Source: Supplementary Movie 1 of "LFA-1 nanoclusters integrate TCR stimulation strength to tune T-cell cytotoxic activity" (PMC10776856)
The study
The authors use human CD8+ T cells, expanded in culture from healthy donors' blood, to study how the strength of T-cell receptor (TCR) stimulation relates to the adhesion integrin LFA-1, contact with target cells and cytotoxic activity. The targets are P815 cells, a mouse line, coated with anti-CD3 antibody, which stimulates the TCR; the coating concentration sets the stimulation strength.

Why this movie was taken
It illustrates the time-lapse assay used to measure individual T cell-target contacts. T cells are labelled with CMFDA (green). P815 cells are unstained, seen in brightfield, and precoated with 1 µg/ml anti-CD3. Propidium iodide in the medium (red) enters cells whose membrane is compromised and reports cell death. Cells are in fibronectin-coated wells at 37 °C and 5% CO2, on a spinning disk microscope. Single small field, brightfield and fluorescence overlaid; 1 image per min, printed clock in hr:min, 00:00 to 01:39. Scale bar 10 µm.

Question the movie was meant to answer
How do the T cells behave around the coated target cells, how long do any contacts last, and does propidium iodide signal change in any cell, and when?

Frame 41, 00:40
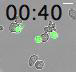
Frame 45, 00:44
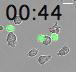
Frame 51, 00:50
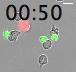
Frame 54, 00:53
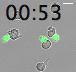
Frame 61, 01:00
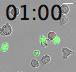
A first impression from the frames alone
Blebs draw back into a smooth sphere 1-2 min before propidium iodide enters for good. Seen: the target collapses at 00:31-00:32 and stays a cluster of blebs until about 00:50. It passes through a compact form into a smooth oval at 00:52-00:53, and lasting dye appears at 00:54-00:55. Known: apoptotic blebbing needs ATP-driven actomyosin, and secondary necrosis involves swelling and permeabilization. Inference: re-rounding may mark the moment cortical contractility fails, with permeabilization following within minutes. Fragments that rejoin must still have been continuous. The order collapse, about 20 min of blebbing, re-rounding, then dye could give an unlabelled morphological clock for CTL killing. One cell only.

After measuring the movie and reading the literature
Video compression blurs when a killed cell reddens
In one target cell held by a killer T cell, about 20 minutes of bubbling ends in a more compact body that carries a death dye, but the moment the dye seems to appear is also the moment the cell crosses a video-compression boundary, so which came first cannot be read from this movie.

The claim is that blebs withdraw into a smooth sphere and propidium iodide enters 1-2 minutes later. It rests on one cell, and the test that matters most came out against it.

What is seen: a P815 target bound by the upper T cell is rounded at 00:28-00:30, breaks into a ragged cluster at 00:31-00:32 and stays so to about 00:50. By eye it is more compact at 00:51 and a smooth-edged oval at 00:53. Measured, the change is not a step: texture spread and the number of dark fragments at 00:51-00:53 lie within the range of the blebbed frames, and the body is only modestly more compact later. It does not swell.

Dye is present by about 00:54. Seven of seven frames from 00:54 to 01:00 exceed the highest value of a neighbouring target measured in the same part of the image. Later the signal is weak: 8 of 17 sampled frames exceed that control.

When dye entered cannot be read. The movie stores colour in blocks, and a block edge runs at y = 32. The target lies above or on it until 00:53 and below it afterwards. Above the edge, colour is often erased to exact grey. At 00:53 the same cell is grey above the line and reddish below. The thin strip of target below the line was already reddish in 7 of 7 measurable frames from 00:45 to 00:52, though it is only 6-16 pixels and touches the green T cells. A strong red patch also lies on the blebbed target at 00:36 and has faded by 00:39. It may be an early leak or a passing red body. Dye before re-rounding is therefore not excluded, which was one of the reader's own refuting conditions.

The source paper reports contact time and dye delay, not target shape. The nearest work I opened follows single CTL targets from apoptosis to secondary necrosis with volume increase (PMC9043813). Blebbing followed by swelling and lysis is established in macrophages (PMC5216131), and blebs rejoining has been described in cancer stem cells (PMC4979437).

I conclude that this one target was probably killed by ordinary apoptosis passing to membrane failure. The apparent sharp dye onset is probably shaped by compression. Contractile failure, continuity of fragments and a killing clock are untested. The second conjugate is no clean repeat, and there is no other movie. The original separate channels would settle the timing.

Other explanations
1) True order as claimed, blebs retract then dye enters 1-2 min later: about 10%. For: shape by eye. Against: compression confound, red strip from frame 46, red at frame 37, one frame per minute.
2) Dye entered earlier, during blebbing (frames 33-53), transiently or continuously: about 40%, compatible with the leading reading. For: frame 37; strips at 46-53. Against: frame-37 colour is orange on the T-cell side and could be a drifting red body, as at frames 8, 23, 48, 51 and 59; strips are 6-16 px.
3) Re-rounding is rotation, focus or the target tucking between the T cells: about 20%. For: about 4 px move between frames 54 and 55, hidden outline at 55-58, no measured shape step. Against: unobstructed oval at 53-54, compact body later.
4) No dye at all, only colour spill: about 10%. For: 9 of 17 sampled frames after 61 are not above the control max. Against: 7 of 7 frames at 55-61 are, and the target is still reddish at frame 100 (R-B 7.7, just above 7.5).
5) Target swap with a passing P815: about 5%. Followed frame by frame from 48 to 54.
6) Blebs fusing to rebuild a surviving cell (blebbishield-like): below 5%.

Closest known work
NEAREST: PMC9043813 (opened): single human CTL on NALM6 targets; apoptosis, then secondary necrosis with sudden fluorescence loss and increased cell volume. Same sequence; reporter-based, no bleb-retraction timing, and swelling that is not seen here.
PMC5216131 (opened): macrophages bleb first and end in GSDME-dependent swelling and lysis, or stay blebbed and disassemble without it. Same order, different trigger and cell.
PMC4979437 (opened): apoptotic blebs fuse to reconstruct cancer stem cells, or go to secondary necrosis. Same idea of blebs rejoining, different fate.
PMC8410835 (opened): transient CTL perforin events (median 30 s) in targets; relevant to an early leak.
PMC6288192, PMC10657445, PMC12401683: opened; background on blebbing, swelling and NINJ1.
Left as new: only the claimed minute-scale coupling of bleb retraction and dye entry, which this movie cannot establish. I did not find it stated in ten searches of open papers; older time-lapse work on CTL killing is recalled, not tested.

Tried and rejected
My first reading took the R-B jump at frames 54-55 as a true dye onset. Rejected after the block-row test. R-G as dye measure: rejected, it swings near T cells (neighbour -2 to 21). Solidity: noisy. Gyration radius and dark-minimum count: no step at 52-54. Second conjugate as a repeat: not clean. Free P815 baseline R-B 0.8, SD 4.3.

